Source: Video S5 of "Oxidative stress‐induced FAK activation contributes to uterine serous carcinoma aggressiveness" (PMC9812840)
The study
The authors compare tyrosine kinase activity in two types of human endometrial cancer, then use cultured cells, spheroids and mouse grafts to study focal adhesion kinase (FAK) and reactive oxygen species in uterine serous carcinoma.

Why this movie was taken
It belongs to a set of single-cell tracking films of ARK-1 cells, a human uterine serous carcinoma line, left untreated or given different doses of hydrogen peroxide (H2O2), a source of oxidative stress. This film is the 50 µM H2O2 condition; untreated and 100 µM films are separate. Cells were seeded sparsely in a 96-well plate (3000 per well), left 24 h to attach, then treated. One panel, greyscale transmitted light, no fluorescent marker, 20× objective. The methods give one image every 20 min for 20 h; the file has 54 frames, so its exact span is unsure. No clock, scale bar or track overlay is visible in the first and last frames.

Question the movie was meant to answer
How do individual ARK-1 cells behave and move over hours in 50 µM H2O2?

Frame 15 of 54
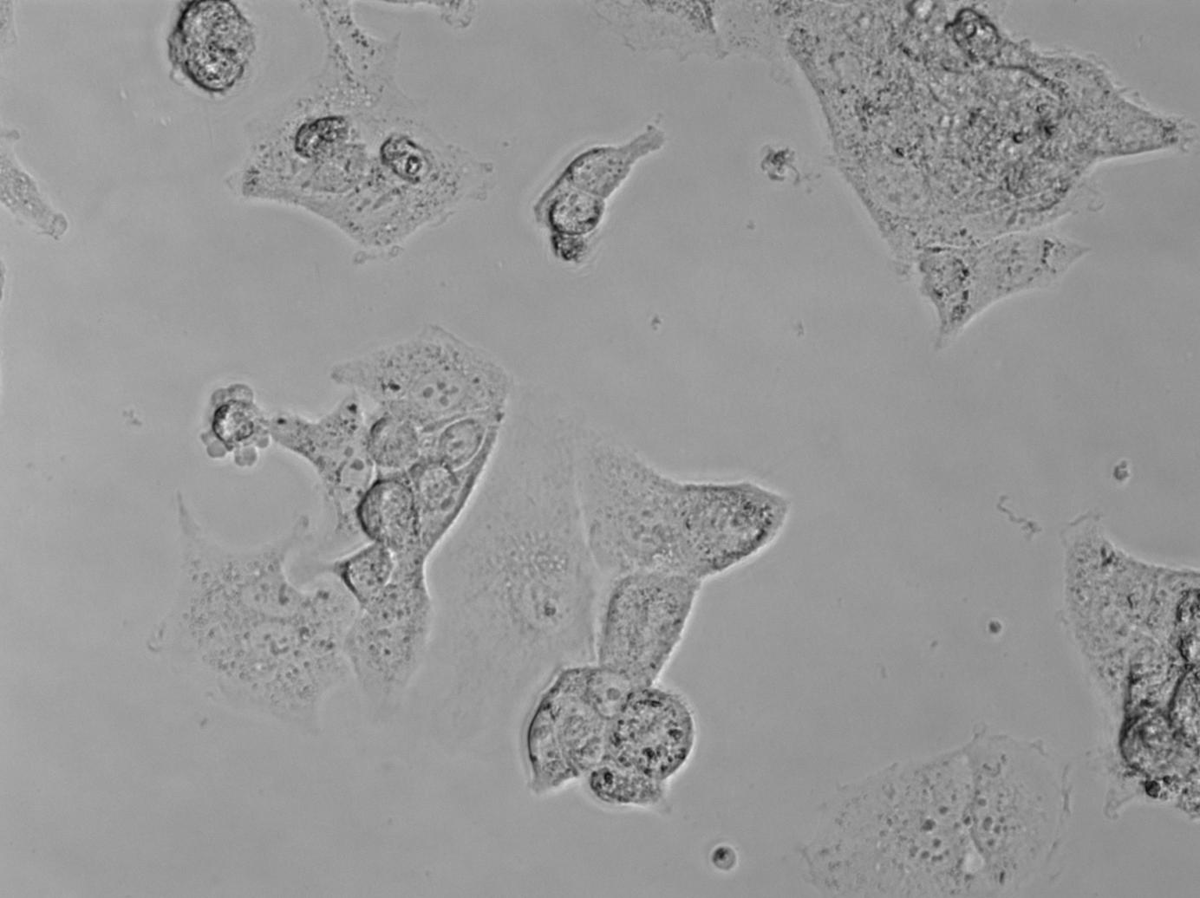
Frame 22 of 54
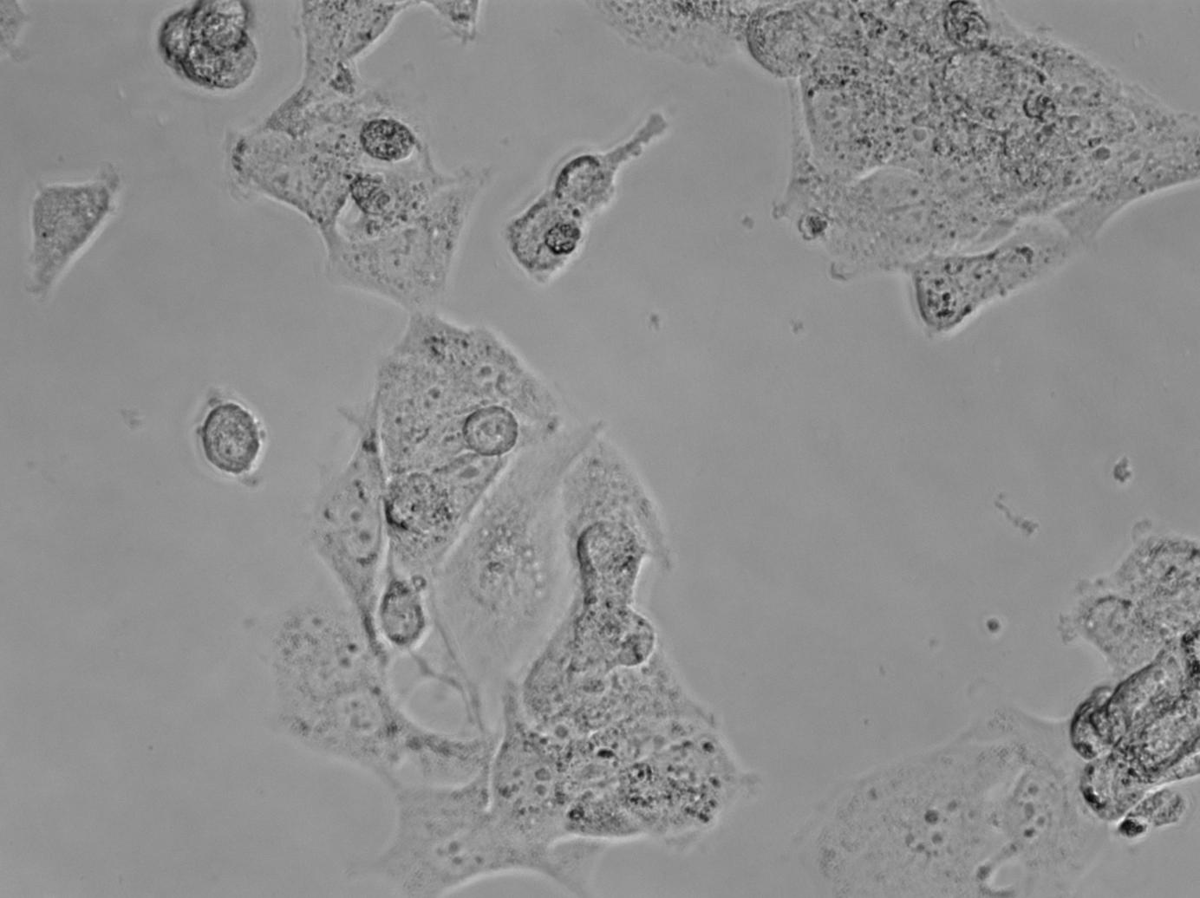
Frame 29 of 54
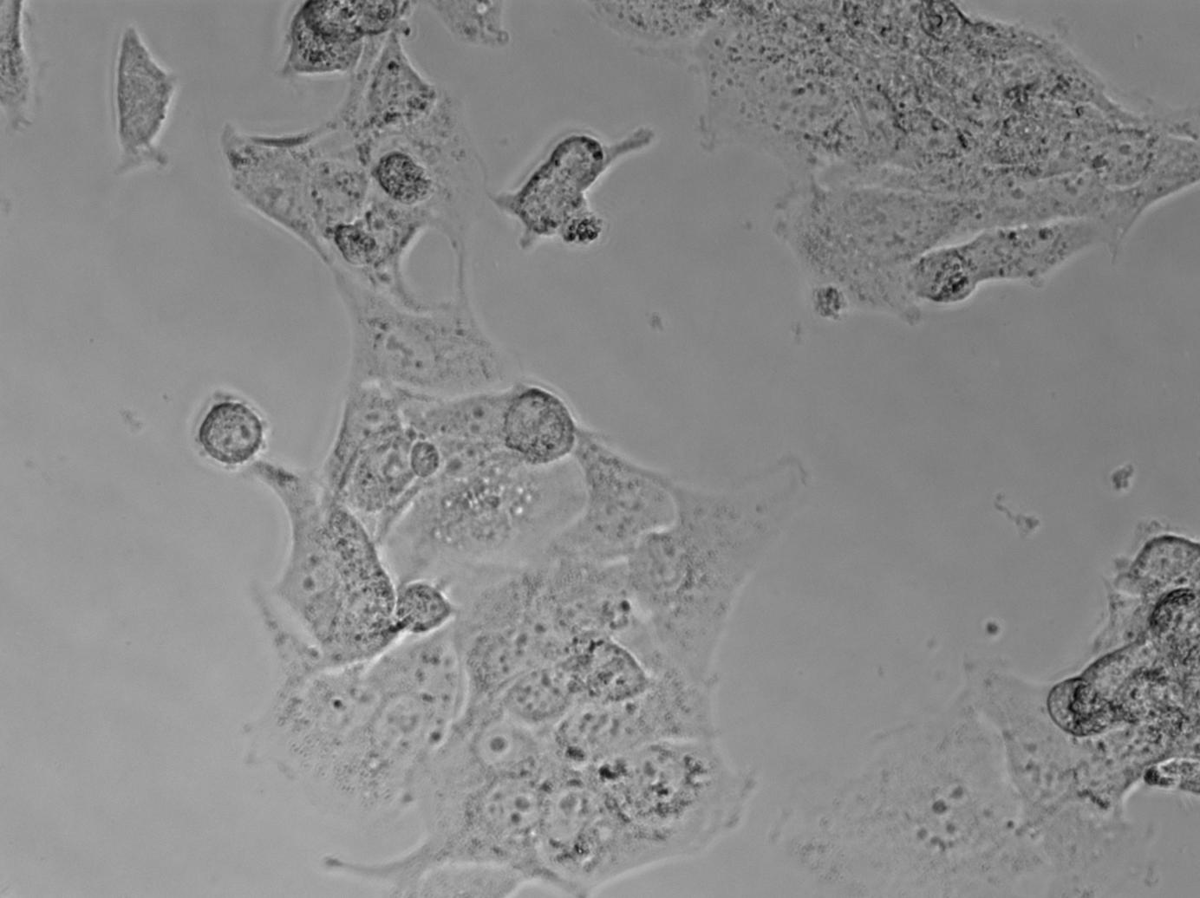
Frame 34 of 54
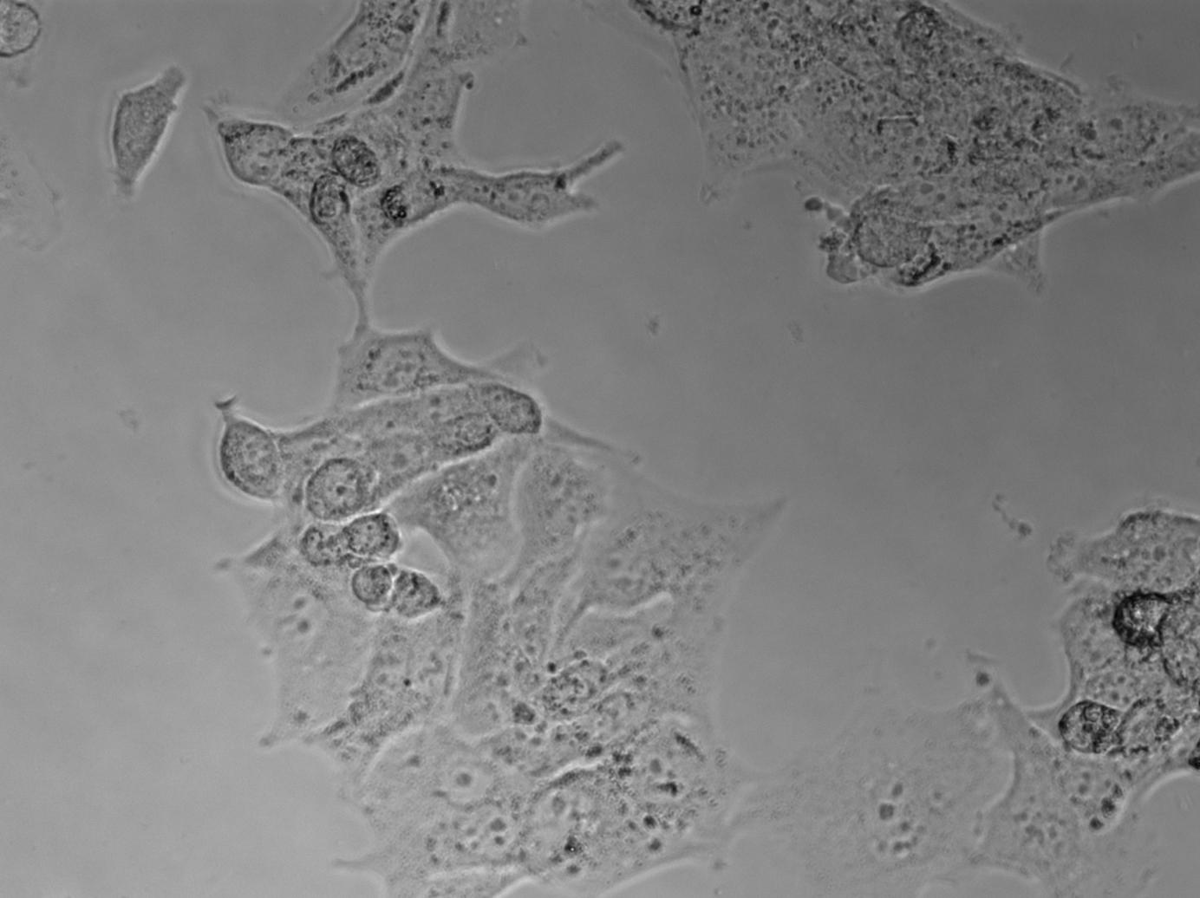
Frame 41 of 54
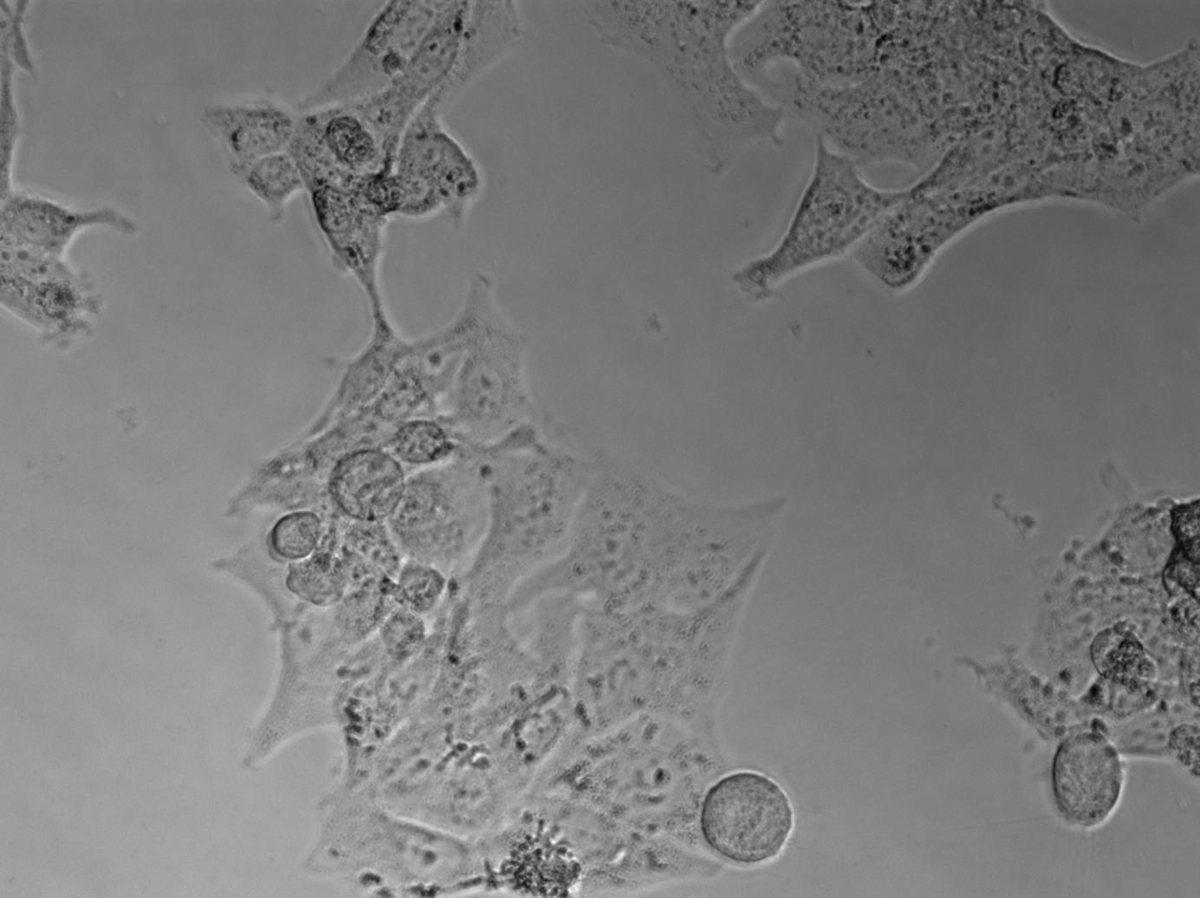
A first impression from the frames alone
A flat neighbour repeatedly reaches the detached sphere before it reattaches, a possible tether or rescue. Frames: the two are joined by a narrow contact at 15 and apart at 16-17. The flat cell points at or touches the sphere at 20, loses it at 22, then extends a process ending at it in 25-31. The sphere turns teardrop-shaped at 32 and rejoins the island at 34. Inference: the neighbour may have kept the sphere from drifting and supplied contact or survival signals, so recovery may not be cell-autonomous. Chance overlap is the main alternative, and the final attachment may involve a different island cell.

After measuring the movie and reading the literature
Rounded cancer cell rejoins island; tether unproven
In one film, one cancer cell that had rounded up beside its island was touched on and off by a neighbour, but it also kept its place in five frames with no visible contact and finally joined through a different cell, so the film does not show that the neighbour held or rescued it.

First, what could not be tested: this film has no cut process, membrane label, depth or comparison of recovery rates, so neither tether nor rescue is tested directly. All below concerns one cell.

In 50 µM H2O2 a cell at the left edge of the central island pulls in, blebs and becomes a sphere at frame 14, still joined by a neck to a flat neighbour. The contacts the first reader saw are largely real. The two are apart in frames 16-18 (62-76 px) and 21-22 (44-59 px), touch at 20, and meet through a tapering process at 25 and 30-31. Stage drift is excluded.

The sphere stays within 13 px of a home site in 5 of 5 clearly separated frames. It is near home in contact frames 14, 15, 25, 30 and 31 as well, so visible contact makes no difference there. Twice, at 19-20 and 23-24, it moves 59-68 px toward the island and returns. In 3 of 3 usable excursion frames the island was still 44-50 px short of home: the sphere had moved to the neighbour. A visible tether is thus not needed to hold it, although a finer thread, or gaps under 14 px, would escape me. A foot-tipped tail at 34 suggests loose substrate anchorage, which is inferred.

The neighbour does not complete the return. Another cell is nearest at 26, the process has withdrawn by 32-33, and the sphere joins along an upper cell at 34. Two smaller cells at 41-45 suggest it then divided.

Some results go against my reading. The sphere's tip points along the process at 32-33. Strong blebs appear in 4 of 5 separated frames and fewer in several contact frames, though time is confounded. Virtual spheres were approached as persistently in 14 of 63 cases, but 14 of 63 sites were also overrun, unlike the real one. Of 3 respreading events without a process, 2 were dividing cells.

Processes reach rounded cells in 3 of 3 other films, two untreated, so contact is not specific to H2O2. Fig. 5, the supplement and the passages read do not report this. The nearest opened paper describes reversible interphase rounding with retraction fibres (PMC10165398); nanotube rescue is shown with markers elsewhere (PMC4572865).

Verdict: contacts partly confirmed; tether or rescue not supported, a small mechanical contribution left open.

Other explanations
1. Neighbour adhesion or pull contributing to the return (about 20%). For: joined process at 30-31; pointed sphere at 32; 27 px step at 31-32. Against: process leaves before the join; the join is to another cell; sphere near home in 5 of 5 separated frames.
2. Survival signal or organelle transfer (about 7%). For: sphere enlarged, lost blebs, probably divided. Against: no marker, no evidence it was dying, blebs already few at separated frame 22. Untested.
3. Probing or attempted engulfment of a dying-looking cell (about 4%). For: repeated touching of a blebbing cell. Against: never enclosed, cell lives.
4. Optical overlap only (about 4%). For: single-plane transmitted light, unresolved under 14 px. Against: process and sphere meet in line in two successive frames.
Open: the 14-15 neck may be leftover junction, as the two cells were touching at 11-13.

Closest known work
PMC10165398 (opened, passages), nearest: interphase HeLa cells round actively after partial de-adhesion, leave retraction fibres and can respread. Same: reversible rounding with residual fibres. Differs: Accutase, no neighbour contact, blebbing avoided. Left as new: only an anecdote of intermittent neighbour contact in ARK-1.
PMC4572865 (opened, passages): UV-stressed PC12 cells rescued through nanotubes carrying mitochondria. Same idea; differs: stressed cells form the tubes, with markers and blocking tests.
PMC10483614 (opened, passages): cancer clusters extend protrusions and merge. Differs: 3D Matrigel, clusters, days.
PMC8124513 (abstract opening only): adherent cancer lines shed viable cells that can reattach; no neighbour imaging there.
PMC10104879 (abstract only): mitotic cells lower matrix adhesion and strengthen adhesion to neighbours.
PMC4807848 (abstract only): rounding stores excess surface in bleb-like protrusions.
PMC5655817, PMC6170572 (abstracts only): anastasis; no death marker here.

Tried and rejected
Stage drift: rejected, at most 3 px up to frame 34. First mask: failed, gave 9 px in every frame; the stricter mask finds visibly separated frames but not gaps under 14 px. Circle fit failed at frame 34; a hand position was used. A neighbour is needed to hold the sphere in place: not supported (5 of 5 separated frames near home), though a finer thread cannot be excluded. My own earlier wording that the sphere held best when untouched: dropped, since contact frames 14, 15, 25, 30, 31 are near home too. Chance proximity: not rejected, 14 of 63. Untreated s004 frames 3-14: too cluttered to score. FAK-inhibitor movies s003 and s007 not opened.

